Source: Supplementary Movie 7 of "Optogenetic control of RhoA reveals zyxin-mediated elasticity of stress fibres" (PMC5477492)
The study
The authors use light to recruit a RhoA-activating protein (the DH domain of the GEF LARG) to the plasma membrane in a chosen region of a living fibroblast. They then follow the cytoskeleton, adhesions and traction forces during and after activation.

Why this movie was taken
The text cites it where the shape of the activation region is compared with the orientation of stress fibres. It shows an NIH 3T3 fibroblast in one greyscale confocal channel. The marker is unsure: the printed caption says mApple-α-actinin (an actin crosslinker), but it duplicates the next movie's caption; the text suggests myosin light chain (mApple-MLC). White boxes should mark the region lit at 405 nm while activation is on. The clock (h:min:s) runs from 0 to 71 min, about 20 s per frame; the number and timing of activation periods are not stated. Scale bar 10 µm.

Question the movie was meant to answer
Does the labelled material move when RhoA is activated locally, and if so, how does its direction relate to the shape of the lit region and to the stress fibres?

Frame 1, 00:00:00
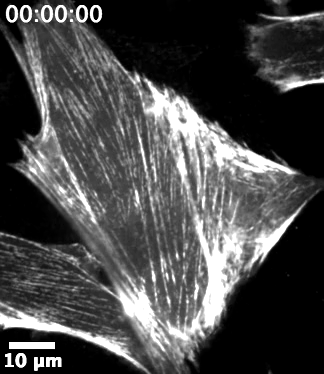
This NIH 3T3 fibroblast is already under tension before any light-driven RhoA activation, its actomyosin organised into stress fibres that run along most of the cell body and fan together toward one end. In such fibres, α-actinin crosslinks actin into bundles, non-muscle myosin II slides the filaments, and focal adhesions pass the pull to the substrate. RhoA-GTP sustains this through ROCK, which raises myosin light chain phosphorylation, and through formins such as mDia, which build actin.

The label decorates the fibres in dashes and beads, as expected for either α-actinin or myosin light chain, since the two alternate along a stress fibre; this frame cannot settle which it is. Signal is densest in thick bundles along the margins, where the smooth, inward-curved edges spanning between anchored corners suggest contractile arcs. Short spikes along other edges are probably retraction fibres or small adhesion-anchored bundles.

No activation box is present, so this is the baseline. Recruiting the LARG DH domain locally should raise RhoA activity there and unbalance tension along fibres that pass through the region. If the fibres act as mechanically continuous cables, labelled material should slide along their axis toward the region, whatever its shape; an isotropically contracting meshwork would instead draw material in according to that shape.

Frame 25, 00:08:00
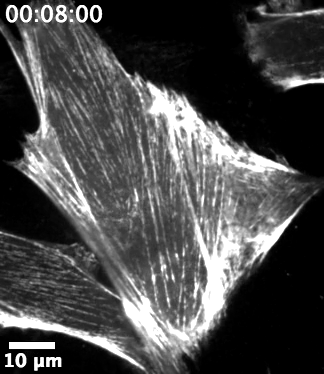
The fibroblast stays in a tensed steady state: for eight minutes its main stress fibres keep their anchorage and orientation and the cell outline barely shifts, so contraction is roughly balanced by adhesion and substrate resistance. No activation box appears, and the beads along the fibres show no sustained, shared flow toward any one point. This makes a useful baseline for judging later movement.

The network still remodels slowly. The thick oblique bundle in the fan becomes slimmer and more sharply defined along its upper half, perhaps as its filaments align or loosely attached ones leave. Beside it, toward the pointed corner, the outermost short, slanted fibre fades while its neighbours persist and look more continuous. Faint, curved strands also gradually appear in the central body, crossing the straight fibres; they may be newly assembled cortical or dorsal actin, or structures coming into focus. These local, uncoordinated changes fit ordinary actomyosin turnover better than a response to RhoA activation.

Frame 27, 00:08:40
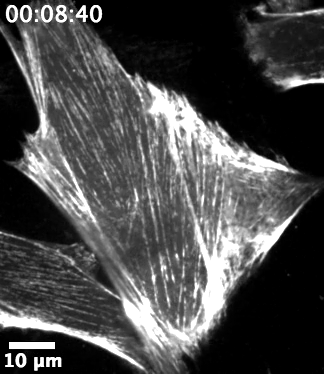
The fibroblast holds its mechanical balance over these 40 seconds. The stress fibres of the fan keep their spacing and anchorage, individual dashes along them stay in register, and neither the margins nor the pointed corner draws in. No activation box is present and there is no directed flow of labelled material, so the cell still appears to be at baseline.

In the central body, one faint, slanted strand below a bright dash looks slightly more continuous. It may be part of the slow strand assembly noted earlier, but the change is close to the limit of what can be resolved and could equally reflect a small focus shift.

In other cells, α-actinin and myosin exchange in and out of stress fibres over tens of seconds to minutes. The stable banding here therefore probably reflects a maintained architecture whose molecules are still turning over, rather than a static one.

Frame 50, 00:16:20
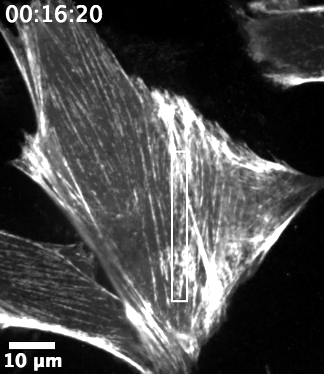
The fibroblast now responds to local RhoA activation: the activation box appears at 10:20, long and narrow and roughly parallel to the nearby stress fibres. For about two minutes little moves; then dashes in and beside the lit strip slide along the fibres at roughly 0.1–0.3 µm/min, several times faster than before the light and with little sideways drift. They converge on two places, the strip's upper end and a site in its lower third where dense dashes already lay. There, material arrives from both above and below and packs into an irregular cluster that spills past both sides, while the middle of the strip stays dimmer.

ROCK-driven myosin activation is probably shortening the fibres most strongly at these two sites, pulling in neighbouring segments, though local assembly could add signal too. Fibres a few micrometres outside the box slide as well, perhaps because they are mechanically linked to the cluster or because active RhoA spreads. The upper margin and lower anchorage rearrange and draw in slightly, whereas the distant cell body shows no comparable flow. Because box and fibres are nearly aligned, this axial flow cannot yet separate fibre guidance from box shape.

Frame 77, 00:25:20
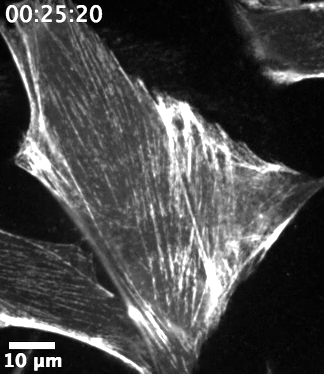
The fibroblast stops contracting soon after local RhoA activation ends, but five minutes later its fibres have barely begun to recoil. While the box stays on, through 20:00, dashes keep sliding along the fibres toward the clusters and the strip's middle fills in too. Signal in the strip climbs to nearly twice its starting level relative to the unlit cell body and peaks at about 20:40, just after the box disappears.

Sliding then halts within about two minutes. The clusters loosen and dim into separate dashes aligned with the fibres, yet the dashes around them stay close to their displaced positions; only from about 24:00 do those above the lower cluster start to creep back, and those below it do not. Probably the GEF leaves the membrane, RhoA-GTP is hydrolysed and phosphatase dephosphorylates myosin light chain. Because the clusters fade before the fibres visibly re-extend, loss of label from them, for instance as myosin filaments disassemble, probably contributes to the early dimming.

A thin fibre becomes distinct, joining the oblique bundle from below, and the upper margin opens into separate bundles with gaps between them. The distant side corner also loses spikes and retracts slightly, perhaps from redistributed tension or spontaneously.

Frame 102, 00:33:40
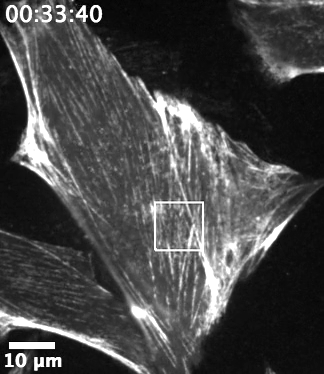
The fibroblast first recoils part-way along its fibres, then begins a second local contraction. Until about 30:00 the dashes above the lower cluster slide back by up to about 1 µm, reversing some of the movement made under light, while the cluster itself thins into straight, separate fibres. Dashes below it stay where the contraction left them, and the upper margin keeps much of its dense material. The recovery is therefore partly elastic, but slow and one-sided.

At 30:40 a square box about 11 µm wide appears, with fibres crossing it steeply. Its interior starts sparse; within one to two minutes dashes from below begin sliding up the fibres toward it at about 0.2 µm/min, while those at its upper side edge slide down. By 33:40 fine dashes fill the square and a brighter cluster forms at that edge, just spilling past it. Renewed RhoA–ROCK activity is probably shortening the fibres here, although recruitment or assembly could also add signal. The movement runs along the fibres with almost no sideways drift even though the square has no long axis, which favours fibre guidance.

Beside the thick oblique bundle, outside the box, an oval gap opens in the labelled meshwork, perhaps because tension pulls it apart or a vesicle displaces it.

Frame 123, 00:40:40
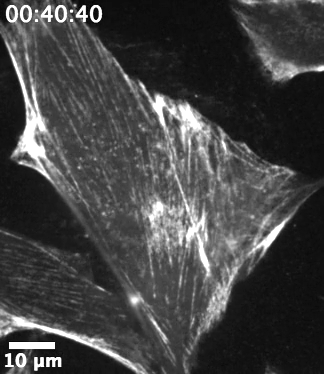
The fibroblast pulls its fibres into the square lit region hard enough for one thick bundle to lose its lower connection. While the box stays on, through 40:20, dashes below the square slide up the fibres at about 0.2 µm/min and those at its upper side edge slide down, each by up to 2–3 µm, with almost no movement inward across the fibres. Signal inside about doubles relative to the distant cell body while the flank below becomes depleted, so part of the build-up is material drawn in. Two dense clusters form; the one near the lower corner grows as a forked fibre collapses into a compact knot by 37:20.

The thick bundle leaving that corner thins where it joins the lower margin, separates between about 38:00 and 39:00, and its tapered tip then retracts toward the box at roughly 1 µm/min. Myosin-driven shortening probably tore it from an adhesion or from neighbouring actin; this label cannot show which. The retraction follows the bundle's own oblique axis, as the sliding dashes follow theirs, so motion here is guided by the fibres. Meanwhile the nearby oval gap fades, so it was transient.

The box is gone by 40:40, yet the clusters remain dense, so relaxation has barely begun.

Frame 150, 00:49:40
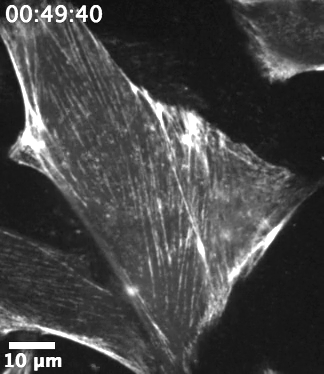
The fibroblast relaxes after the second activation, and its fibres now visibly recoil. With no box present, signal in the square peaks at about 41:20 as sliding inward runs on for a minute or two, then the clusters loosen and are largely resolved into straight, beaded fibres by 45:40. From about 43:00 the dashes that had slid in from above and below move back out along the same fibres, by roughly 1–3 µm, and this continues through 49:40. Recovery, like contraction, follows the fibre axis even though the lit region had no long axis. Falling RhoA–ROCK drive probably lets anchored fibres re-extend elastically; unbinding from the clusters could also contribute to the dimming.

The torn bundle does not recover in the same way. Its tip retracts about another micrometre by 43:00 and its bright end shortens into a compact swelling, with a thin strand below it that may be a renewed or previously faint connection.

Elsewhere tension is still being redistributed. The upper margin draws in by roughly 1–2 µm as its dense material extends inward, and from about 45:00 the bundle along the lower side margin becomes brighter and longer, perhaps taking up load the torn bundle no longer carries.

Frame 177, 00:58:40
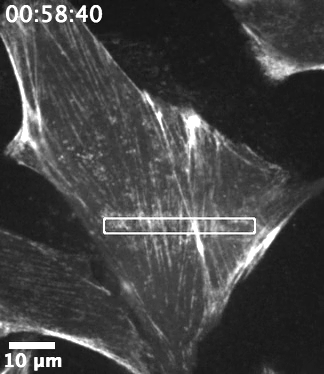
The fibroblast begins a third local contraction, now with the lit region at a steep angle to its stress fibres. The long, narrow box, on from 51:00, crosses many fibres at once. As before, the response lags: only faint gathering shows by 54:00, then a band of fine dashes builds within the strip and slightly beyond its long edges.

Dashes slide into the strip along the fibres, from above by up to about 1.5 µm and from below by up to about 1 µm, with little movement along the strip itself among the straight central fibres. The band therefore spans much of the strip's length instead of collapsing toward its centre. Each fibre is probably shortening where RhoA–ROCK activates myosin, drawing material in across the strip's short axis, although local recruitment could contribute. Taken with the earlier strip, whose long axis lay along the fibres, this favours fibre guidance over box shape.

The torn bundle brightens from its swelling up into the strip. Outside the box, the dense material at the upper margin condenses into a compact knot. It gathers toward the margin, away from the strip, and leaves only a thin tail pointing to it, so simple pull toward the lit region does not explain it. The nearby margin draws in slightly.

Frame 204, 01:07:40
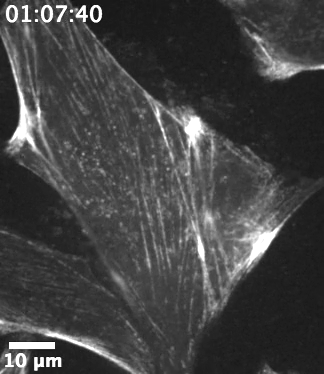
The fibroblast relaxes for a third time, and its recovery again follows the fibres. The box is on through 1:00:40, and the band of dashes is densest at about 1:01:00, nearly twice as bright as before the light relative to the unlit cell body. It loosens by 1:03:20, is about half dispersed by 1:05:40, and leaves long, straight, beaded fibres where short dashes had crowded. Dashes above and below the former strip slide back out along the fibres by roughly 1 µm. Loss of RhoA–ROCK drive probably lets anchored fibres re-extend, spreading material back across the strip's short axis, though unbinding may help.

Near the lower side margin, where straight fibres are sparse, wispy strands running roughly along the strip remain and converge on the marginal bundle, which thickens and brightens. This poorly aligned meshwork may have contracted differently, with less elastic restoration.

A small cluster beside the torn bundle also persists. The upper-margin knot rounds up almost in place, while the upper edge of the pointed corner pulls back about 3 µm, leaving a thin, faint tail along the lower margin. Not all the redistributed tension is reversed.

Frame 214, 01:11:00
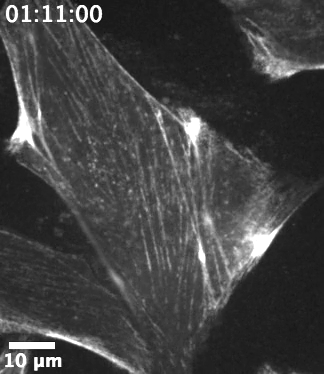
The fibroblast's central fibres have largely settled after the third relaxation. With no activation box present, they keep their course, spacing and beading, and no labelled material gathers again in the former strip. This suggests the light-driven RhoA–ROCK pulse has ended and contraction there is again balanced by anchorage.

The poorly aligned meshwork between the lower side margin and the pointed corner is still remodelling. Its wispy strands lose definition and merge into a diffuse haze, the upper edge of the corner pulls back by roughly another micrometre, and the marginal bundle condenses into a shorter, thicker wedge that bulges inward. Residual myosin activity may be drawing strands into it, though disassembly or a focus change could also blur them. The upper-margin knot, the torn bundle's swelling and the small cluster beside it persist, so these changes outlast the contractile drive.

Across the three activations, dashes slid toward the lit region along the fibres, and many slid part of the way back afterwards, whatever the box shape. That supports fibre-guided, partly elastic sliding, without excluding local recruitment.

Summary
This fibroblast keeps its shape by balancing myosin contraction along stress fibres against anchorage to the substrate. Until 10:20 it held that balance with only slow remodelling. Three light activations of about 10 minutes followed, in a strip nearly parallel to the fibres (10:20–20:00), a square (30:40–40:20) and a strip steeply crossing the fibres (51:00–1:00:40). Each time, after a lag of roughly one to three minutes, dashes slid along the fibres toward gathering sites in or beside the lit region, and signal there about doubled relative to the unlit cell body. It peaked within a minute of the light ending and was half dispersed 4–7 minutes later, while many dashes slid part of the way back. Recruited LARG DH probably raised RhoA–ROCK activity and shortened the fibres locally; when that drive fell, anchored fibres could re-extend. The cell did not return to its starting state. A thick bundle lost its lower connection at about 38:00–39:00, the upper margin condensed into a knot, and by 1:11:00 the lower side margin held a compact wedge.

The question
Yes, labelled material moves, and it moves along the fibres. Individual dashes can be followed: they slide up to 1–3 µm toward the contracting region, commonly at 0.1–0.3 µm/min, with little sideways movement among the straight fibres. Before the light and in the distant cell body and neighbouring cell, there is no comparable flow. In the square, which has no long axis, and the crossing strip, dashes enter along the fibres; in the parallel strip they move along its length. Box shape therefore selects which fibre segments contract, and the fibres set the direction. Recoil along the same fibres supports an elastic component, clearest after the square and the crossing strip, one-sided after the first strip. Sliding may not be everything: signal summed over the fibre fan rose 10–35% during activation and fell afterwards, so recruitment, influx or a focus change may contribute. This is one cell, with no control lit without the GEF. The strong gathering resembles the study's myosin light chain movies more than its α-actinin movie, so the label is probably myosin light chain.

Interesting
First, in the parallel strip, dashes converged on two sites, its upper end and a place in its lower third, while the middle stayed dimmer (16:20). The lower site already held dense dashes before the light and drew material from both sides, so contraction may concentrate where myosin is already abundant, or friction with the substrate may confine sliding. Confidence is moderate; moving the strip along the same fibres, with photobleached fiduciary marks, would separate these.

Second, the torn bundle kept a compact swelling, and a thin strand spans the gap below it at 1:11:00. This could be repair or a surviving thin connection. In other fibroblasts, stress fibres thin and lengthen by 2–5 µm at strain sites in under a minute and are repaired with zyxin (PMC3749209); here the tip retracted over several minutes and the bundle did not regain its former thickness. Confidence in the tear is fairly high, in repair low; imaging zyxin and paxillin, with and without zyxin, would help.

Third, the upper-margin knot and lower marginal wedge formed outside the lit regions and outlasted activation, and the pointed corner's upper edge kept retracting. Repeated pulling may irreversibly collapse weakly anchored networks, but spontaneous remodelling or phototoxicity is possible. Confidence in a causal link is low to moderate; compare cells lit without the recruitable GEF, or treated with a ROCK inhibitor, while measuring traction.

